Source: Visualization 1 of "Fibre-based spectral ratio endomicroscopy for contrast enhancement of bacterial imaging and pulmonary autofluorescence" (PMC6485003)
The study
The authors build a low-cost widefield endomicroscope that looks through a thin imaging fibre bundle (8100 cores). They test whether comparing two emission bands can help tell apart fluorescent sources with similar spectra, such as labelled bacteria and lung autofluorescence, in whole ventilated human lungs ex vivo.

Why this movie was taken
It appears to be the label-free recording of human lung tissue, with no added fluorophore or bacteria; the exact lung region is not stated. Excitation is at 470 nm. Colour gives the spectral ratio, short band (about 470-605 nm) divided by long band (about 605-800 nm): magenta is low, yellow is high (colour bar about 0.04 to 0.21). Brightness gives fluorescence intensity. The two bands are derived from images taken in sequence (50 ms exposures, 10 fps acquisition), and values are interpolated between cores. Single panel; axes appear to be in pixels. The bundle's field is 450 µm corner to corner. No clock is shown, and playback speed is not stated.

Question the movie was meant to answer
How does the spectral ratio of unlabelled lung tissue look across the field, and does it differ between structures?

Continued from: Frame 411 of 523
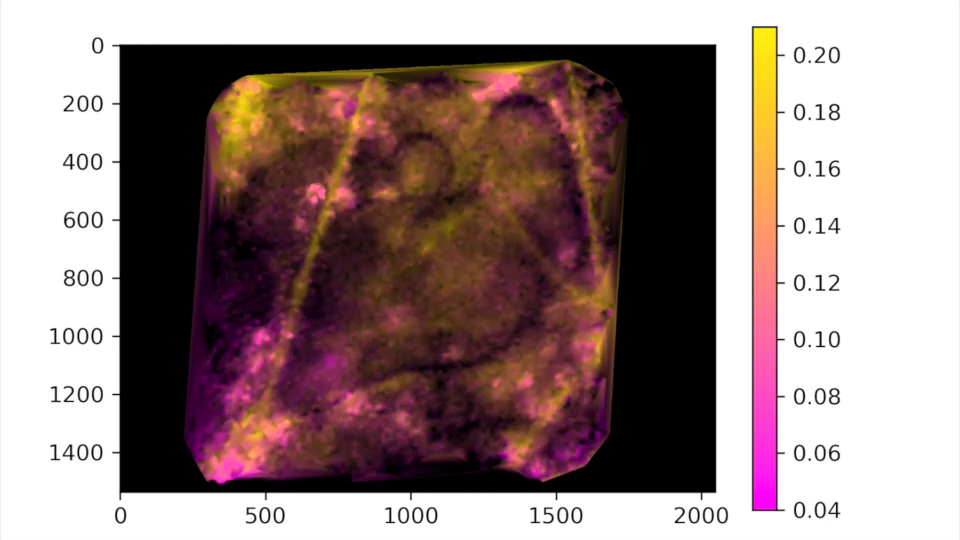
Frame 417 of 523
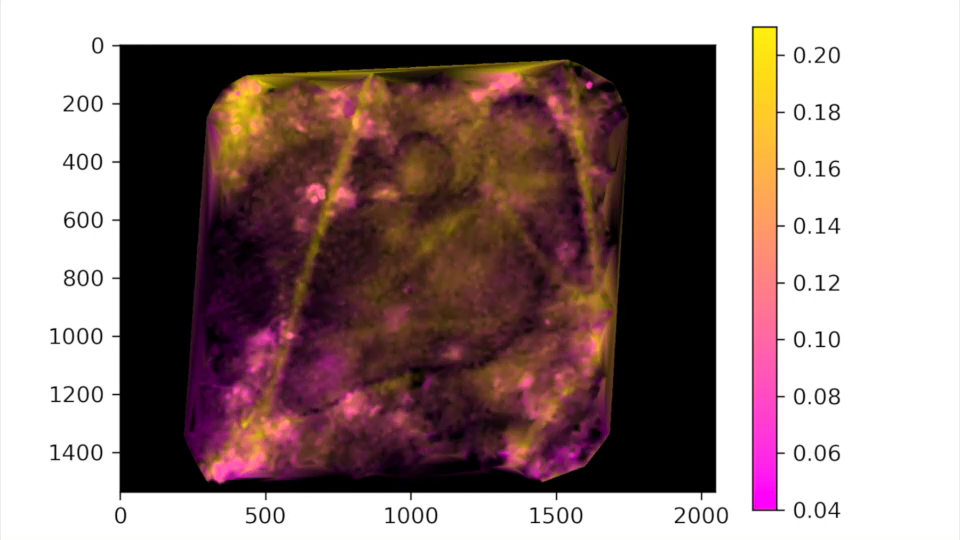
The lung tissue and the large pocket between its two strands are almost at rest. The pocket's lower rim keeps its course to within about 3 µm, and the long strand, the ring-like body, the streaks inside the pocket and the low-ratio bodies beyond the rim all stay within a couple of micrometres. Forces on a bubble or clear fluid pocket are therefore probably near balance over this short interval, and no drainage can be seen.

The dim gap below the rim persists, so the surge has not been reversed; only small patches beside it change. The long strand stays at high ratio, and the ring-like body keeps its dim centre, consistent with one attached macrophage.

A tiny low-ratio speck inside the pocket has come and gone at exactly the same place in the field since the start, even while the tissue moved beneath it. It is therefore probably a property of one fibre core rather than a pigment granule.

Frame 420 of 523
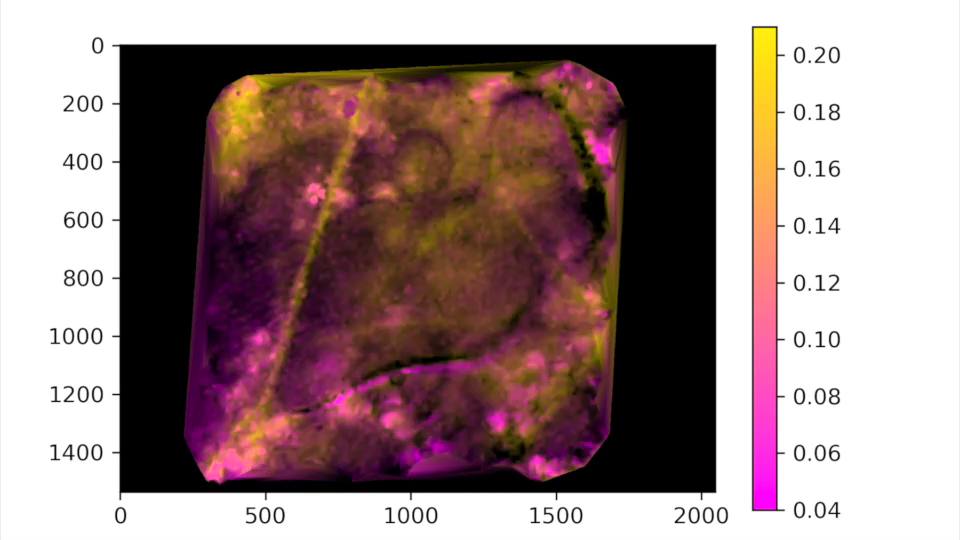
A new surge abruptly disturbs the fluid and loose material around the large pocket in a single image step, while the lung's long strand and its ring-like attached body stay in place. The pocket's lower rim draws inward by about 6–8 µm and material outside it rearranges. Low-ratio bodies now occupy parts of the former dim gap, as cells or debris would if carried in by fluid, so that gap was not lasting. Streaks inside the pocket barely move, again favouring a clear bubble or fluid pocket over fixed tissue.

The second strand is pushed outward, away from the long strand, by at least 10 µm along its upper length, as the rounded pocket beside it enlarges slightly. A dim, high-ratio band is left along its old course and a bright, very low-ratio patch lies on the side it moved to; a strand shifting between the two bands would give this pair. The pocket probably pushes it, but tissue tilt or fibre pressure could move both, and breakage is not shown. The dark line and low-ratio fringe at the large pocket's rim have the same cause, with the fringe marking where the rim had been.

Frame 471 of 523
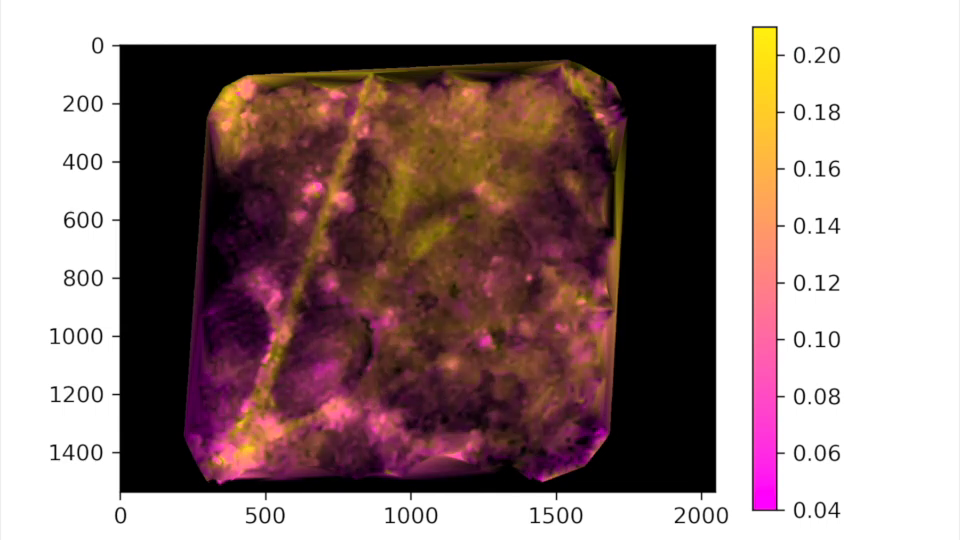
The large pocket over the lung's fibre scaffold gives way: it first shrinks steadily, then most of its outer part is lost within a few images. Its lower rim creeps inward by about 45–65 µm and bends, then swings quickly toward the long strand, until only a smaller rounded pocket remains against the lower strand, roughly 75–80 µm long and still shrinking. Draining or squeezed-out air or fluid would fit, as would break-up into several bubbles; fainter rounded outlines now flank the strand, and a small round outline near its upper part goes in the same collapse. The balanced state I inferred was therefore temporary.

The high-ratio streak stays in place and grows clearer once the rim has passed, good evidence for a tissue fibre beneath a transparent pocket. The uncovered area is granular, with scattered low-ratio spots, perhaps cells or debris on the wall. During the collapse, a low-ratio clump appears some 40 µm farther up the outer side of the strand, probably displaced, while the attached bodies shift little.

The second strand continues outward by about 20 µm and does not return. A short high-ratio stretch still lies at the edge of the field, so the fibre is intact there, but the rest of its length has left the view. The rounded pocket beside it has spread toward the space it left.

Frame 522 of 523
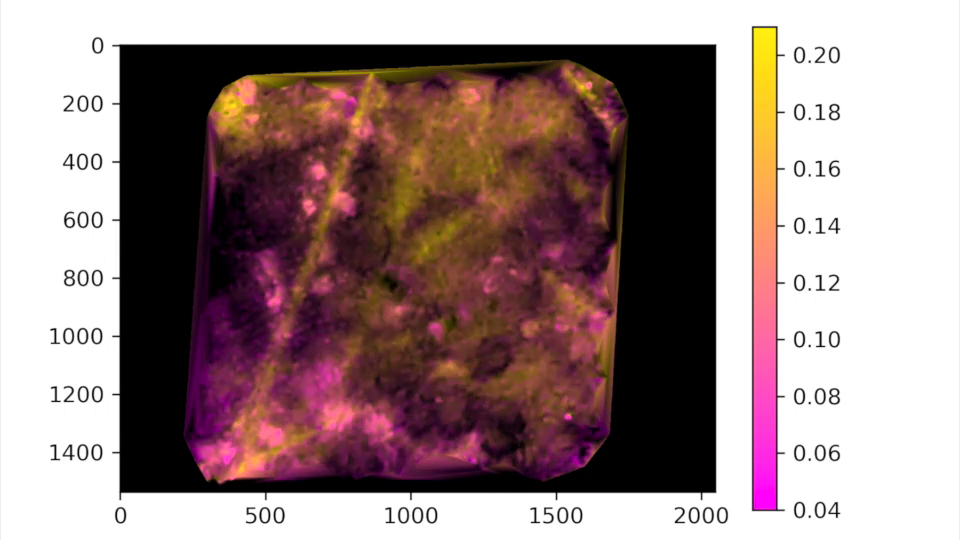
The last pocket beside the lower long strand drains away, leaving the lung's fibre scaffold covered only by diffuse loose material. Its rim retreats steadily by about 25–30 µm toward the foot of the strand, then the outline is lost midway through the interval. A low-ratio haze takes its place, perhaps mucus-like debris or out-of-focus cells as fluid fills in. Shrinkage before loss favours drainage or squeezing-out over sudden rupture, though the final step could still be either.

The strand keeps its course, but its lower part dims and its ratio falls where the haze spreads, probably from overlapping sources, while the branch at its foot shows more clearly. Low-ratio bodies outside the upper strand shift about 10 µm early, while one across from them stays, so they may be only loosely attached or lie in another layer.

Across these movements, fibres usually remained higher in ratio than the compact bodies, suggesting real spectral differences; their chemical sources remain unproven.

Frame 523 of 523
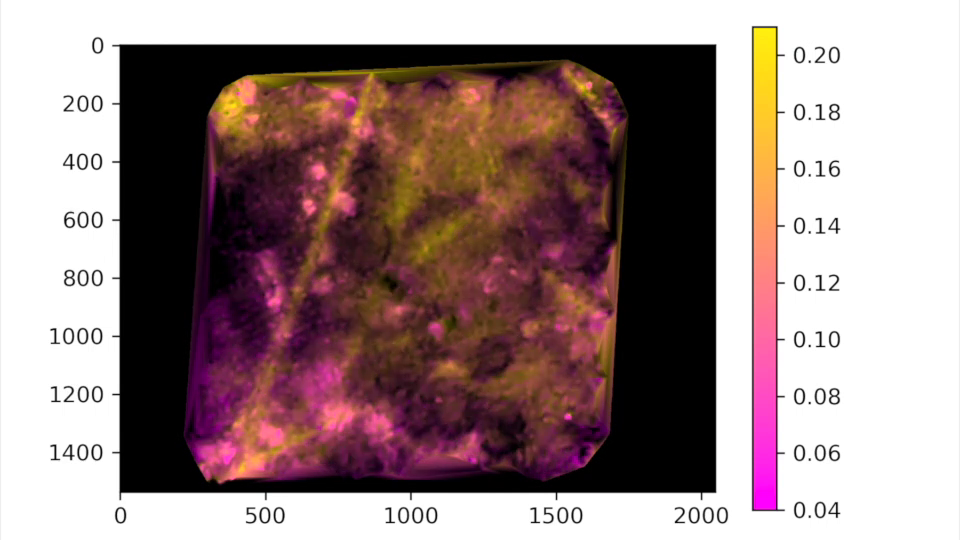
The lung tissue shows no change here because this last frame repeats the image before it: the long strand, its branch, the streaks once seen through the pocket and the low-ratio bodies all keep their places and ratios. It cannot show that the fluid has come to rest, adds no independent support for stable ratios, and cannot settle whether the last pocket drained or ruptured.

The movie ends with the probably elastin-rich fibres still higher in ratio than most compact bodies, which may be macrophages or debris. One such body still has a small, dim high-ratio patch beside it, a pairing that movement between the two bands could produce, so not every local contrast here need reflect a different fluorophore.

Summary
Distal lung depends on elastic fibres that let thin air-space walls stretch and recoil, while macrophages patrol the surface; this movie shows fibre-like strands beneath mobile material. Only frame numbers give times, and the picture renews only every third frame. In frames 137–195, the long strand kept its course while low-ratio bodies and rounded pockets slid over it, hiding and re-exposing it. A large pocket spread between the two strands by frame 216 and retreated by 228, and its border then rocked back and forth by 20–30 µm. Near frame 258 the strands moved apart by roughly 25–30 µm, carrying attached bodies, so the scaffold yielded too. Between frames 291 and 309 the pocket's border swept on by about 85 µm; the pocket then expanded slowly, stayed nearly steady to 417, and mostly disappeared by 471. At frame 420 the second strand was abruptly pushed outward and most of it left the field. The last pocket was lost before 522. Fixed streaks seen through the large pocket favour bubbles or clear fluid over solid tissue. Ventilation or changing fibre pressure probably drove these movements, but no breathing cycle can be identified.

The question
The movie answers it in part. Unlabelled lung is not spectrally uniform: the well-exposed strands mostly measure 0.15–0.19 and one corner is also high, while the clearest compact bodies lie near 0.09–0.12. Frames 177, 309 and 417 show this best; frames 309 and 417 matter most because little moves there. The contrast recurs after cover and movement, suggesting real differences between structures. However, the ratio also falls where loose material overlies a strand, and sequential bands create false contrast at moving edges, as in frames 150, 297 and 420. All these differences are small beside the labelled signal: in the study's companion movie, this same recording shown on a 0.30–0.40 scale sits wholly at the bottom, whereas recordings with labelled *P. aeruginosa* have areas clearly above it. Neither movie identifies the fluorophores.

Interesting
First, the large pocket's border rocks between frames 228 and 291, then sweeps about 85 µm by 309 as one continuous line. It could be a bubble or fluid interface moved by small pressure changes, with surfactant affecting how easily it slides. I am confident of the movement, moderately of a bubble or fluid pocket. Fast simultaneous two-band imaging with a fluid dye and recorded airway pressure would test it.

Second, the strands separate near frame 258, and the second strand jumps outward near 420 as the rounded pocket beside it enlarges. Pockets could deform the fibre scaffold, or tissue tilt could move both. I am confident of the movement, less so of its cause; stretch is not shown, because the long strand slides across a nearly still side branch. Recording airway pressure and tip force, then staining elastin and collagen, would separate these.

Third, a low-ratio body beside the long strand shows a dim centre, clear at frames 309 and 417, while staying attached through nearby flow. By 523 the ring is no longer clear. An adherent, pigmented macrophage around a dim nucleus is possible, with low to moderate confidence; a cell cluster remains possible. Macrophage and nuclear labels with confocal imaging would test this.

